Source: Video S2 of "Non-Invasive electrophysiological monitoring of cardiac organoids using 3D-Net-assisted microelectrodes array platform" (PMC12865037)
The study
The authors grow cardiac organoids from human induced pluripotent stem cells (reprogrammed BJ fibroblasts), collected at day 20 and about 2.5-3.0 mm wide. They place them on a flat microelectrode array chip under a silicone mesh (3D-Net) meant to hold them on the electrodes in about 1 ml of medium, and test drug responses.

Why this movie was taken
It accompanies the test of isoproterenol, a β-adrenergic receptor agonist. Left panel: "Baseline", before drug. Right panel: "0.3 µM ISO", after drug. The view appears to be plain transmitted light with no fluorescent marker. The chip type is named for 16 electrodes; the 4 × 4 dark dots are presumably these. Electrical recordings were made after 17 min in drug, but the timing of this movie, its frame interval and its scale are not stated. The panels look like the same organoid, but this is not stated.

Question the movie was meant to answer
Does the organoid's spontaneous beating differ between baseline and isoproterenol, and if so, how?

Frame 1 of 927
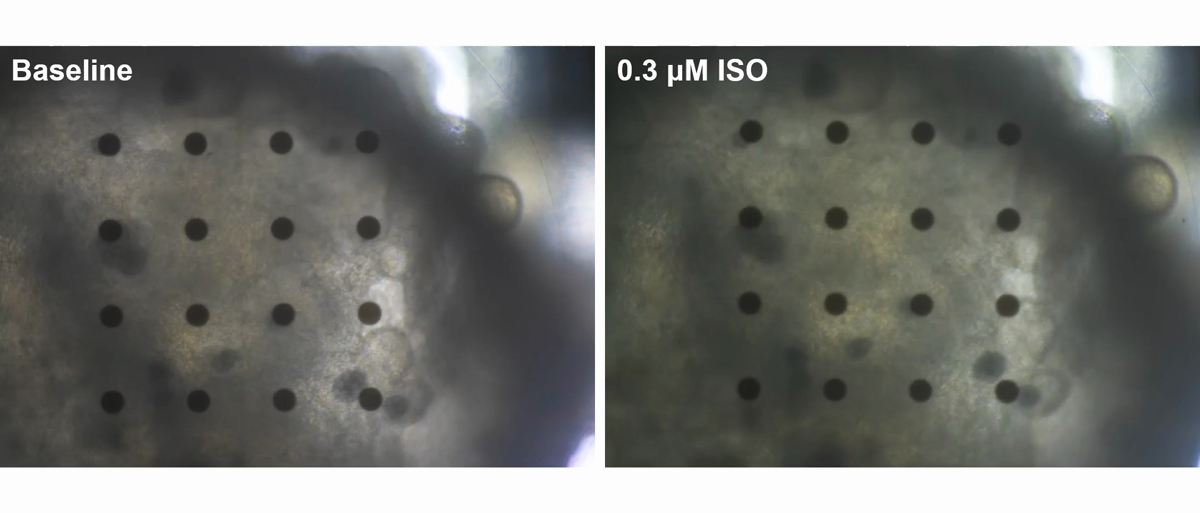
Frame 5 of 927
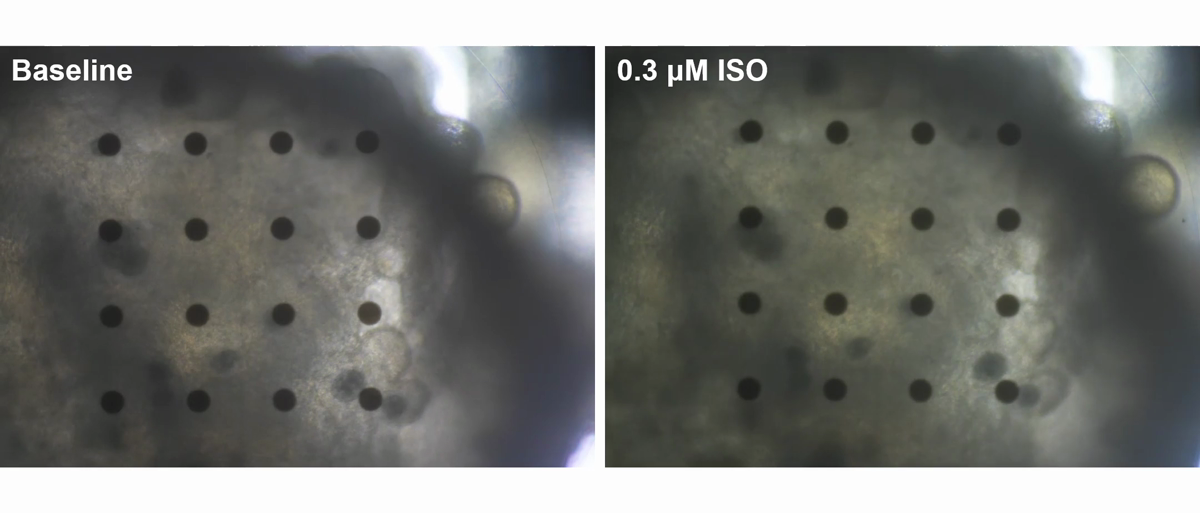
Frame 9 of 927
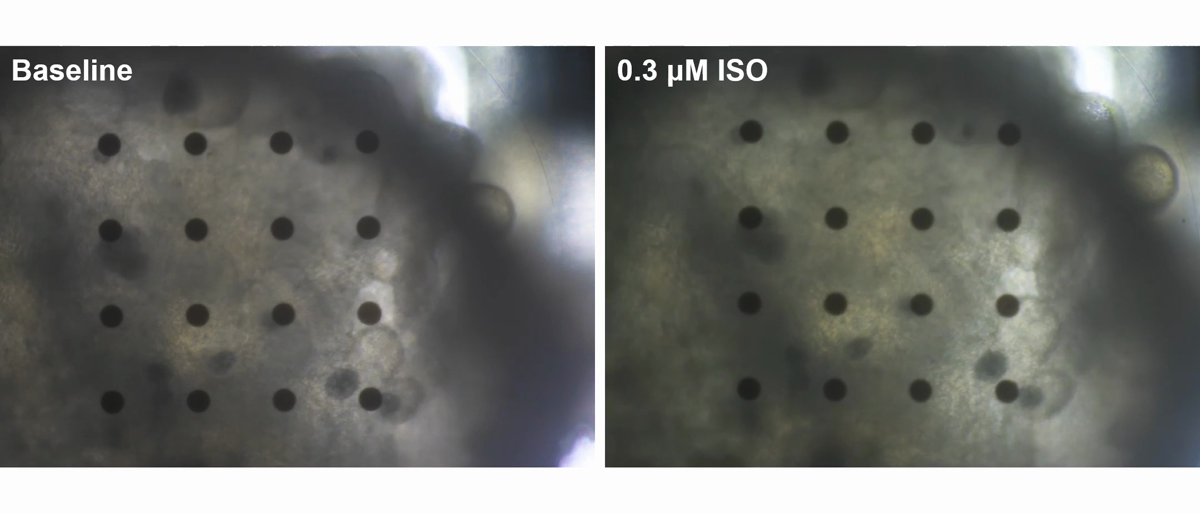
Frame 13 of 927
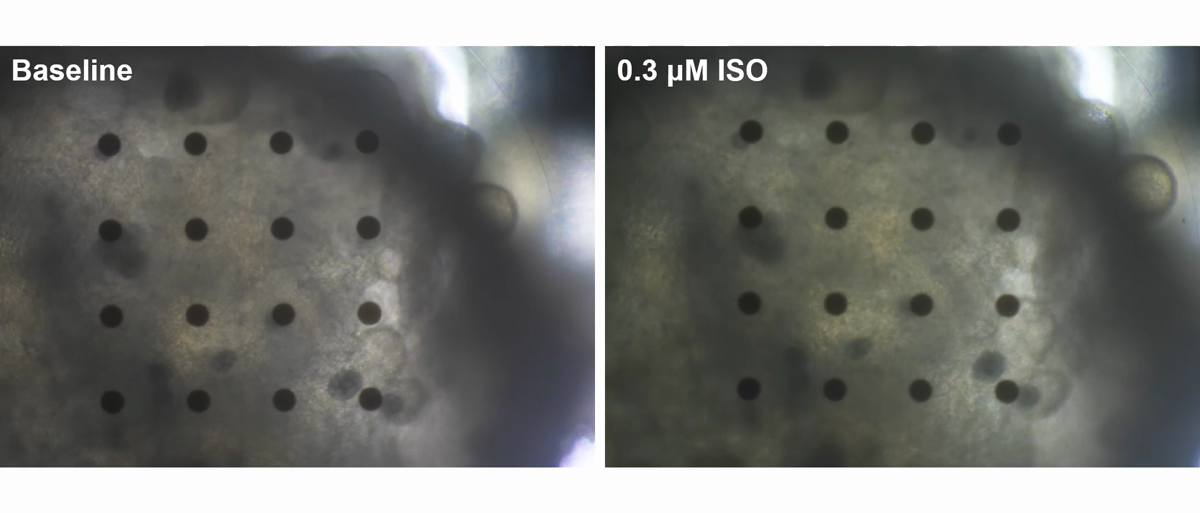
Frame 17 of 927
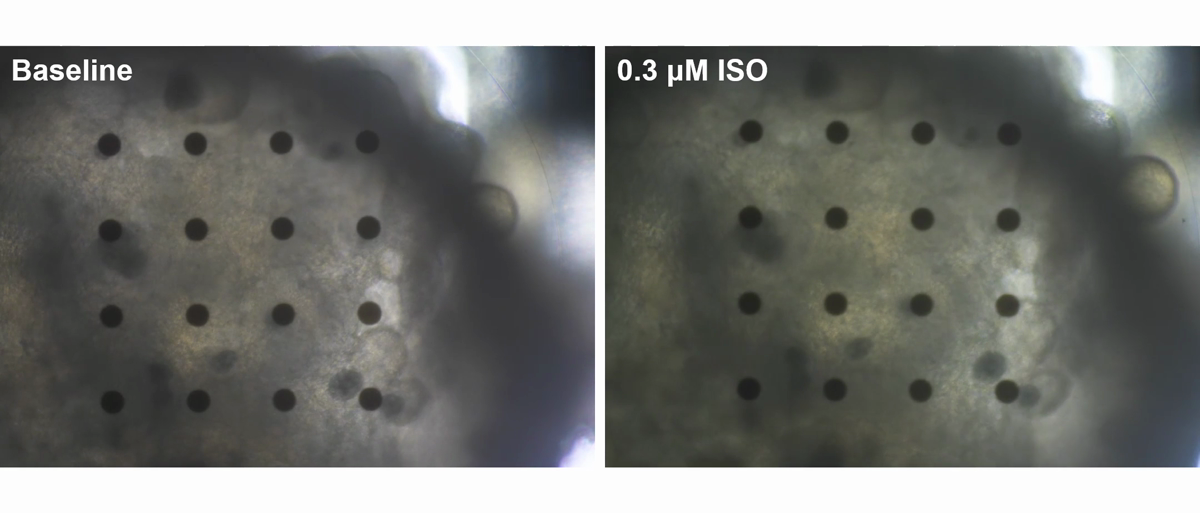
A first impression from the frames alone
Each baseline beat has a second, inward phase that is much smaller under isoproterenol. The frames show baseline tissue swinging outward, then inward past rest while tissue over the electrodes converges slightly, then settling. Under isoproterenol the outward swing remains but the inward swing is much smaller. Inference: the inward phase could be elastic rebound, which a short cycle would cut off. It could also be a second muscle domain over the electrodes that shortens late. In that case the drug might have synchronised the two domains, or the second domain might have weakened or failed at the higher rate. The background describes beating only as a single rhythm. Multiphasic motion is known in iPSC-cardiomyocyte layers held on rigid surfaces, so a substrate effect is also possible.

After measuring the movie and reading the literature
Cardiac organoid stretches then squeezes; isoproterenol shrinks the squeeze
In one lab-grown heart organoid, every analysed resting beat first stretched the tissue over the electrodes and then pulled it inward past its resting position, and in the isoproterenol recording that inward step was much smaller over the electrodes but remained at the left margin; whether the drug or just the faster beating did this is untested.

First, what is missing. Pacing at the drug rate, calcium or activation maps and a second organoid in drug are not available, so cause and mechanism are untested. Everything below concerns one organoid.

In the baseline panel the organoid does not make a simple twitch. Each contraction carries the right edge and corner cyst outward and upward and stretches the tissue over the electrodes. About eight movie frames later that tissue draws together, passes inside its resting position, and settles without ringing. Five landmarks enclose an area that grows 3.9% and then shrinks 6.1% below rest on average over 22 beats, while the electrodes move no more than 0.15 px.

In the 0.3 µM isoproterenol panel the period falls from 37 to 16 movie frames. The area swing falls from 10.3% to 3.0%, and 56 of 56 drug beats lie below every baseline beat; five of six interior markers do the same. These swings do not depend on where rest is placed. Three results limit the claim. The cyst's swing is unchanged (9.5 to 10.2 px). The left inclusion falls below baseline range in only 7 of 56 beats. At the left margin inward motion persists in 10-11 of 11 patches, by an amount that depends on the rest definition. The outward motion over the electrodes also falls, from 3.9 to 2.7 px.

Simple recoil is unlikely at baseline: inward motion exceeds the first displacement in 19-22 of 22 beats for five interior markers. The sixth does so in only 11, and the cyst's vertical motion not at all. Sequential shortening of opposed parts of a hollow wall fits best, and the paper shows such a chamber. In drug, complete late failure and two-to-one response are not supported. Greater overlap, rate-dependent weakening and changed contact or focus remain.

The pattern is not general: neither of two other movies shows it. The vehicle organoid moves essentially one way and the E-4031 organoid's interior shrinks once per beat.

The paper uses this video only to show faster beating; I found no motion analysis in the text, Figs 1-4 or supplementary text. Multiphasic contraction is already known in iPSC-cardiomyocyte layers on rigid surfaces, where isoprenaline at fixed 1 Hz pacing did not significantly change its extent (PMC9299844). That contrast makes rate the first thing to test. I judge the motion real, the mechanism partly supported, and the finding a new organoid example of a known kind.

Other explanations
1) Elastic rebound cut off by a short cycle (about 10-15%): against it, net area loss and overshoot in 5 of 6 interior markers; for it, upper inclusion ratio 0.98 and cyst y fit passive return.
2) Simultaneous electrical activation with unequal contraction strength or kinetics, as modelled in PMC9299844: fits equally; cannot be told from conduction delay.
3) Rate rather than drug: untested; drug cycle (16 frames) is about as long as the whole baseline two-phase movement. Perhaps the likeliest proximate cause.
4) Complete failure of the late region: contradicted by the left margin (inward >1 px in 10-11 of 11 patches). Two-to-one response: no alternation found.
5) Changed contact, focus or shape between recordings (about 20%): tint differs and well-matched interior inclusions sit 3-7 px from their baseline place (electrode check 1-3 px). The DMSO movie kept its pattern after exchange, but in another organoid.
6) Camera shake or frozen frames: rejected. Unequal playback speed of the panels is not excluded; it would change periods and gaps, not amplitudes.

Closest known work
NEAREST, PMC9299844 (opened): hiPSC-CM monolayers on rigid glass or plastic contract in several phases although action potentials are identical; its model has stronger cells shortening while neighbours stretch. Same: multiphasic motion, stretch then shortening, 300 nM isoprenaline. Different: 2D, and at fixed 1 Hz pacing isoprenaline did not significantly change the share of multi-peaked areas. Left as new: the same kind of motion in one hollow 3D organoid, with the inward phase reduced in unpaced drug at a higher rate. The contrast points to rate as a candidate.
PMC7511828 (opened in part): motion vectors with field potentials in hiPSC-CM sheets; contraction began at multiple sites; isoproterenol sped fast relaxation. 2D; no reversal of this kind in the passages read.
PMC8828044 (opened in part): asymmetrically paced engineered heart tissue as a dyssynchrony model; no isoproterenol effect on motion phases in the passages read.
PMC10716988 (not opened; abstract): early shortening then rebound stretch with delayed ventricular wall.
No organoid match; only 8 searches of open papers.

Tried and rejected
Single-reference flow for the drug panel and median-as-rest ratios (opposite direction, biased): replaced by pre-onset rest and by rest-independent swings. My first report said left inward motion rose from 2.0 to 3.0 px; a check shows this depends on rest definition, so it is withdrawn. Divergence maps noisy, though the electrode-square means agree in direction (+1.2/-4.6% to +0.8/-0.4%). Alternans and two-to-one response: none found. Registration of rest shape failed for bleb and dark blob and is doubtful for the cyst. Bud track slipped in drug. File frame rate unreadable.

